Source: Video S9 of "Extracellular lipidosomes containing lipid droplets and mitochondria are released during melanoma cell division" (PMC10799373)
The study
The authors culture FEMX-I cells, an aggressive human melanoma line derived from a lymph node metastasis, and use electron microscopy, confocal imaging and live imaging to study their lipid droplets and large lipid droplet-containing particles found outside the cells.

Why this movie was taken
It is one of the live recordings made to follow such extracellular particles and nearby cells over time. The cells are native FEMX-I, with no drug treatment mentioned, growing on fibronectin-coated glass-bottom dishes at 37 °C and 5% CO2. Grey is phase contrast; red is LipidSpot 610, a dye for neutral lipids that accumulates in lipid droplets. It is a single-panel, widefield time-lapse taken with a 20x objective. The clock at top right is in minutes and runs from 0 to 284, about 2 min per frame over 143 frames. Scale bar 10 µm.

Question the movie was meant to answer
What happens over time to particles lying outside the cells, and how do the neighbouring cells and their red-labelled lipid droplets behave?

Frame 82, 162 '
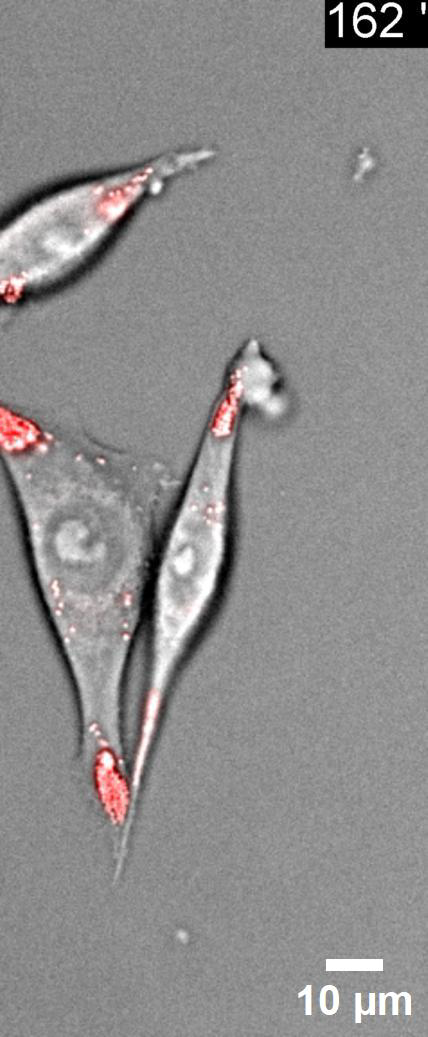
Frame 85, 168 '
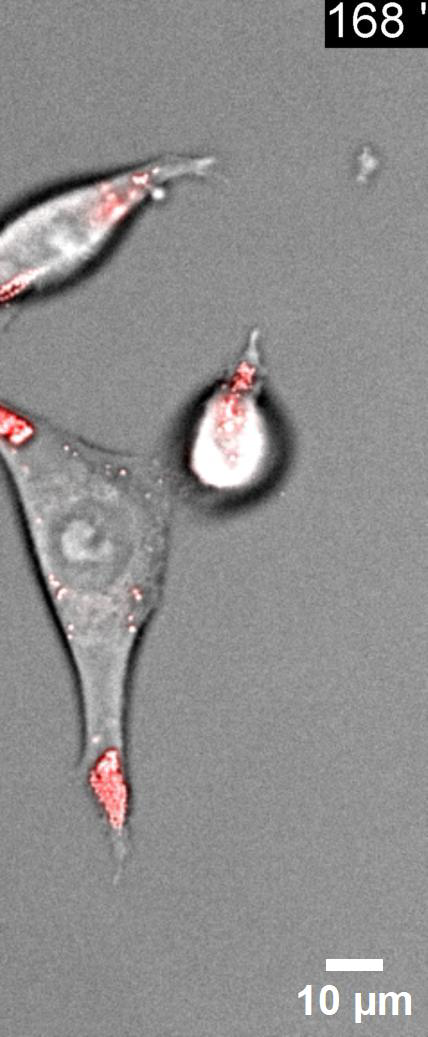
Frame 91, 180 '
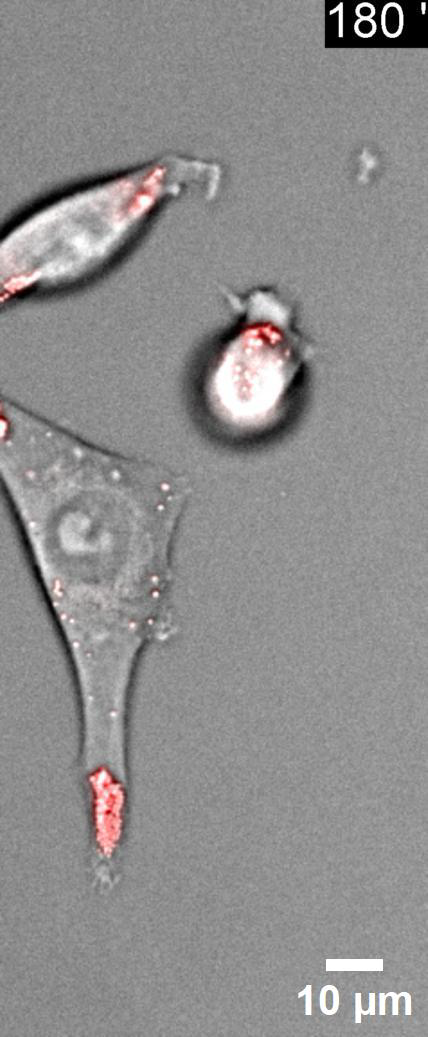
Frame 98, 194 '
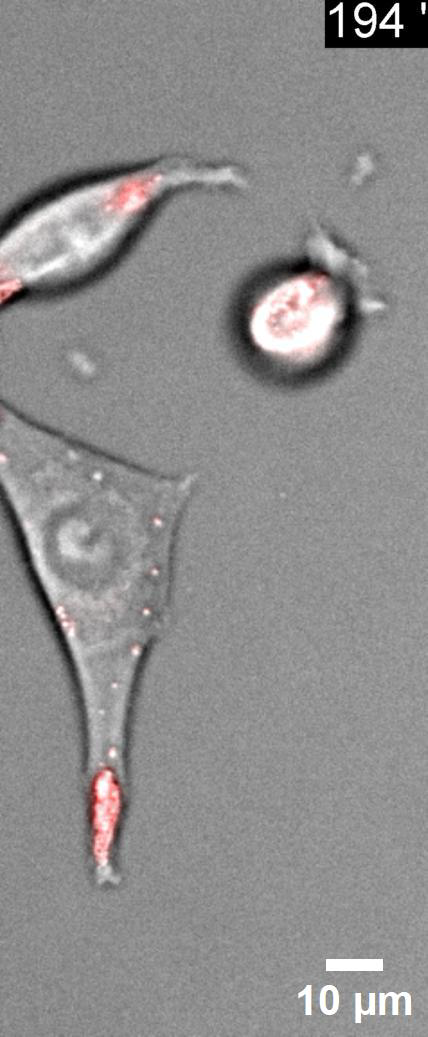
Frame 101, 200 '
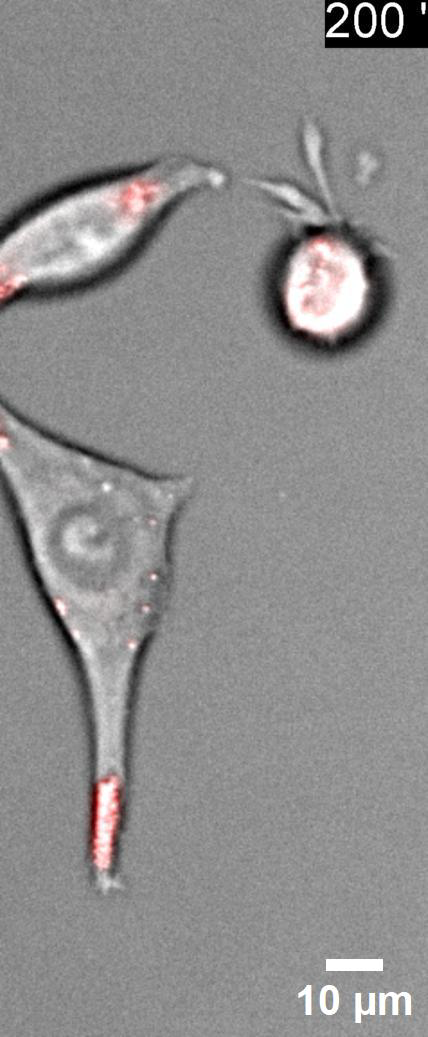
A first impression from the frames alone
Lipid-bearing extracellular particle is lost at the cell front, and a similar-sized lipid-cored body later shows inside that cell. Seen: the particle stays round and fixed for about 160 min. It leaves its site as a ruffle engages it, and the site is bare after the cell passes. From about 228 min a round phase-dark body, 4-5 µm wide with a LipidSpot-positive centre, travels with the cell. Inference: the tumour cell has engulfed a lipid-carrying particle, which could deliver lipid between cells. The contrast differs (bright particle with two spots outside, dark body with one central spot inside). This could mean a fluid-filled or digesting phagosome, but it also leaves room for an unrelated vacuole beside the cell's own droplet. The thick rounded cell hides about an hour of the sequence.

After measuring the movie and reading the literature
Melanoma cell takes up a lipid-bearing particle
In one cell of one movie, a 4-µm lipid-carrying particle leaves its spot when a migrating melanoma cell touches it, and about an hour later a similar-sized dark, lipid-stained body is seen inside that cell; the authors had already described this movie as showing uptake.

The link between the particle and the later body is not proven: the particle is hidden for about an hour and no label tells its lipid from the cell's own. What follows rests on one particle and one cell, with one parallel case in Video S8.

Extracellular lipidosomes are large lipid-filled particles that FEMX-I melanoma cells leave behind. Here one, 3.6-4.0 µm wide, sits still on the glass for 160 minutes. Its red signal appears only at some focal planes, so its changing brightness is optical. At 160' a migrating cell touches it. One frame later the site is vacant, a blurred blob hangs on the ruffle, and the cell rounds up. The site is later bare.

From 224-228', as the cell flattens, a round phase-dark body is seen beside the nucleus until the movie ends at 284'. It is about 3.7-3.9 µm wide, like the particle. Its red signal is above the surrounding ring in 8 of 8 measured frames, but nearby droplets are as red, and the excess nearly vanishes in frames 136-137. No such body was seen in the cell before contact. The large neighbour shows none in sampled frames; the top-left cell briefly shows a droplet cluster with a dark rim that partly resembles it. Automatic detectors failed, so there is no count of look-alikes.

Video S8 helps most. A cell arm captures a red particle, and a dark, red-stained body lies inside within one or two frames and moves towards the nucleus. The change from bright outside to dark inside therefore needs no digestion. That body fades from view by about 24 minutes.

A second object weakens the link in S9. The same cell meets irregular debris that disappears by 210', 15-20 minutes before the body is seen. It has no lipid stain in focused frames, which favours the particle, but not decisively in a single widefield plane.

I put capture of the particle at about 85% and identity of the body with it at about 65%. Membrane enclosure, route of entry and lipid delivery are untested.

The core is not new. The paper presents this movie as lipidosome uptake, prints it in Fig. 5B, and marks the equivalent S8 body in Fig. 5A. Fig. 5B ends at 179', so only the late body in this cell is unreported. I score it low.

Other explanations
1. Fluid macropinosome or swollen endosome made by the cell, with its own droplets over or near it (about 20%). For: strong ruffling, droplets of equal redness around it, one widefield plane, weak red excess in frames 136-137, and a droplet cluster with a dark rim in the top-left cell in about frames 119-125. Against: none seen in this cell before contact; the look-alike seems smaller and short-lived; S8 gives the same body by direct capture.
2. Body made from the debris engaged at 206-210' (about 12%). For: closer in time and on the same right flank. Against: debris is irregular and red-free.
3. For the particle's fate: stuck to the outside, or knocked off and floated away. For: in frames 82-83 the blob is beside the ruffle, not inside. Against: nothing like it is seen released in the field.
4. Focus, drift or splice artefact (under 3%). Focus does change red and brightness, but the site stays empty while the field remains visible.

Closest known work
PMC10799373 (source; the only paper opened): same movie and same uptake claim, with the equivalent internal body shown for Video S8. Left as new: only the late body in this S9 cell and the debris caveat.
Seen as search abstracts only, not opened: PMC10093843, melanoma vesicular bodies of about 0.5 to over 10 µm acting on brain endothelium; PMC11377571, melanoma melanosomes staying intact in receiving cells; PMC4453128, macropinocytosis raising exosome uptake in cancer cells, far smaller vesicles.

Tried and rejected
A first measurement used wrong coordinates for the particle site and was redone. An automatic dark-disc detector gave 1,712 hits in the main movie, many on halo gaps and cell edges; a template match gave high scores (0.7-0.9) in pre-contact frames too, and its tracker locked on to the halo. Neither separates the body from background, so there is no count of look-alikes, and absence elsewhere rests on visual checks of sampled frames. The idea that the bright-to-dark switch means digestion was rejected because S8 shows it almost at once. S6 and S7 were dropped because their phase contrast is opposite.

